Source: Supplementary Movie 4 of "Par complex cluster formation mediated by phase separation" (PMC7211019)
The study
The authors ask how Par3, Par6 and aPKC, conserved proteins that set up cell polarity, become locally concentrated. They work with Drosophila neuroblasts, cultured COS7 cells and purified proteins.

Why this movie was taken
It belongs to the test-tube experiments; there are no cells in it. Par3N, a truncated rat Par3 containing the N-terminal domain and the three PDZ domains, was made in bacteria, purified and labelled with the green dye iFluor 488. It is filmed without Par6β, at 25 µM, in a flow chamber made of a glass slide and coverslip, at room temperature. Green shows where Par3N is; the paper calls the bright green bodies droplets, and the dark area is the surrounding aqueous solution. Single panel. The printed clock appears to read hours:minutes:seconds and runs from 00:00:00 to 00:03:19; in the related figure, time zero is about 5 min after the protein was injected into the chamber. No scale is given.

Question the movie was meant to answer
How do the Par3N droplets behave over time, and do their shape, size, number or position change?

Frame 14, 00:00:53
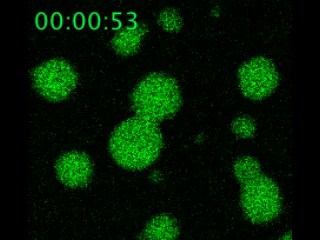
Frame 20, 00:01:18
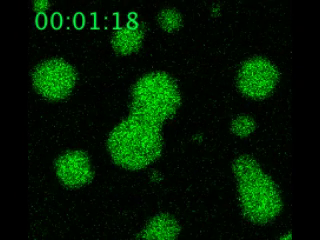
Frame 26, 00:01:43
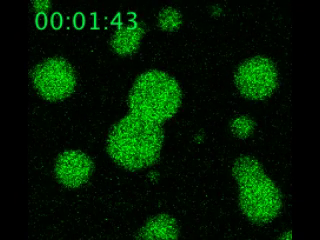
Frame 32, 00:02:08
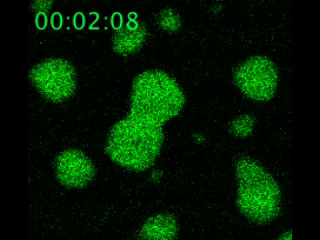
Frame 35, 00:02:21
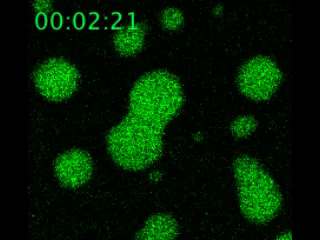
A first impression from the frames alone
After fusion the upper Par3N lobe widens outward and its rim sharpens, so the body lengthens slightly instead of shortening. Seen: until about 1:10 the upper lobe has a softer edge than its partner. Between about 1:10 and 1:43, roughly half a minute after the neck opens, its section widens, its rim sharpens and its far edge moves outward by a few percent of body length. Isolated neighbours, other than the upper-right droplet, change little. Known: a freely coalescing liquid pair should shorten as it rounds. Inference: the upper droplet may at first have been held higher, or attached weakly, and its glass-wetting partner then pulled it down through the neck. Wetting would thus pass from one droplet to the other by fusion, with wetting and rounding opposing each other. The delay after neck opening is the unexplained part.

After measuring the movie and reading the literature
One fused droplet abruptly widens, probably gripping glass
About 45-50 seconds after two protein droplets began to join, one of them abruptly looked wider and sharper-edged, most likely because it finally stuck to the glass; this blurred-to-sharp switch was seen in only one droplet, and whether joining caused it cannot be told.

What cannot be tested comes first. Nothing here images the glass contact: there is no z-stack and no coated-glass control, so wetting and its trigger are inferred from one optical section.

What is seen is solid but single. After two droplets of purified Par3N join, the upper lobe's section keeps a radius near 21.8 px until about 75 s, then widens by 14.7% while its soft rim sharpens by more than a pixel. Sharpening is centred on 81 s and widening on 87 s, some 45-50 s after the neck appears. The section lengthens by 2.5-3% and stays long. It is the only one of six soft-rimmed resident droplets to do this, and controls do not sharpen, which excludes focus drift.

The likeliest account is abrupt attachment to the glass. Four droplets with no neck, two here and two in Movie 5, also widen with the rim sharpest early, so spreading itself does not need fusion. But these were already sharp, mid-spread or just arriving when first seen; none shows a resident turning from blurred to sharp, and two of five unfused Movie 5 droplets did not widen. The paper's DIC panels show the upper rim going from faint to strong between 1 and 2 min, yet its width looks unchanged (by eye). A droplet settling into the plane therefore remains a real rival, and lengthening of the whole body is not shown.

Did the partner cause it? I cannot tell. Of the six residents, one of two that fused switched and none of four that did not. The lower-right fusion gave no switch, and in Movie 5 the smaller lobe of the main pair retracts early on instead. I first read the sector timing as starting on the far side. Pooled, the far and middle rims move together (difference 0.3 s, -7.6 to 7.4), with the neck flanks 11 s later. That gives no sign of a contact line sweeping out from the neck, but filling of the neck could mask one.

The source paper uses the movie only to show fusion, in a chamber with no coating mentioned. Its supplement and review file show fusions of Par3N with Par6β, one rounding by 180 s and one older pair staying teardrop-shaped. That condensates wet slides and that pinning distorts fusion measurements is already published (PMC10586374). What is left is one case of probable adhesion partway through a fusion, and a caution against reading Par3N's fluidity from this pair's failure to round up.

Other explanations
1. Fusion helped or triggered the wetting (reader's idea), about 30% as a contributing cause; overlaps the main explanation. For: among 6 soft-rimmed residents, 1 of 2 that fused switched and 0 of 4 that did not, too few to judge. Against: the lower-right body, fused to a sharp small arrival (rim 1.4-1.7 px in its first two frames only), did not switch; 4 droplets widen without a neck; no neck-side start seen (not decisive).
2. Settling or tilting of an unspread droplet toward the focal plane, about 25%. For: DIC width looks unchanged (by eye); far and mid rims move simultaneously, as settling would also give. Against: it does not explain the elongated outline of the lower droplet's episode; that is a different droplet. Not separable here.
3. Whole-field focus or stage drift, <3%: controls do not sharpen.
4. Material entering through the neck, about 5%: lower-lobe radius does not fall (25.0 to 25.3 px); does not explain sharpening.
5. Disturbance by a droplet that appears at top left between frames 18 and 19, 1-2 frames before onset: distant, coincidence likely, untested.

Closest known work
PMC10586374 (opened), nearest: condensates adhere to and wet common surfaces; pinning causes surface tension from sessile-droplet fusion to be underestimated; BSA droplets lowered onto PEG-silane wet at once and are immobilised. Same: surface contact interfering with fusion. Left as new: one lobe apparently switching tens of seconds into a fusion, one event, contact inferred.
PMC8514506 (opened in passages): condensates fall, fuse and settle on a coverslip; no wetting during fusion in passages read.
PMC10663989 (abstract only): sessile-drop surface tension. PMC10439220 (abstract only): staged coalescence on oil-impregnated surfaces. PMC7211019: source paper.

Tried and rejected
Focus drift, jitter, saturation, brightness creep. Material transfer. My own claim that the change begins on the far side: fine sectors suggested it, pooled sectors did not (far vs mid 0.3 s, -7.6 to 7.4; left vs right 4.6 s, -5.7 to 14.7). A simulated simultaneous expansion gives equal times in all zones but did not model neck filling, so the flank delay remains ambiguous. Rim-width timing by sector was too noisy (errors 11-51 s). Late Movie 5 fits of the small lobe failed as that movie lost focus, only early values used. Movie 8 is DIC hexanediol dispersal with no such event in sampled frames. Movies 1-3, 6 and 7 were not opened.

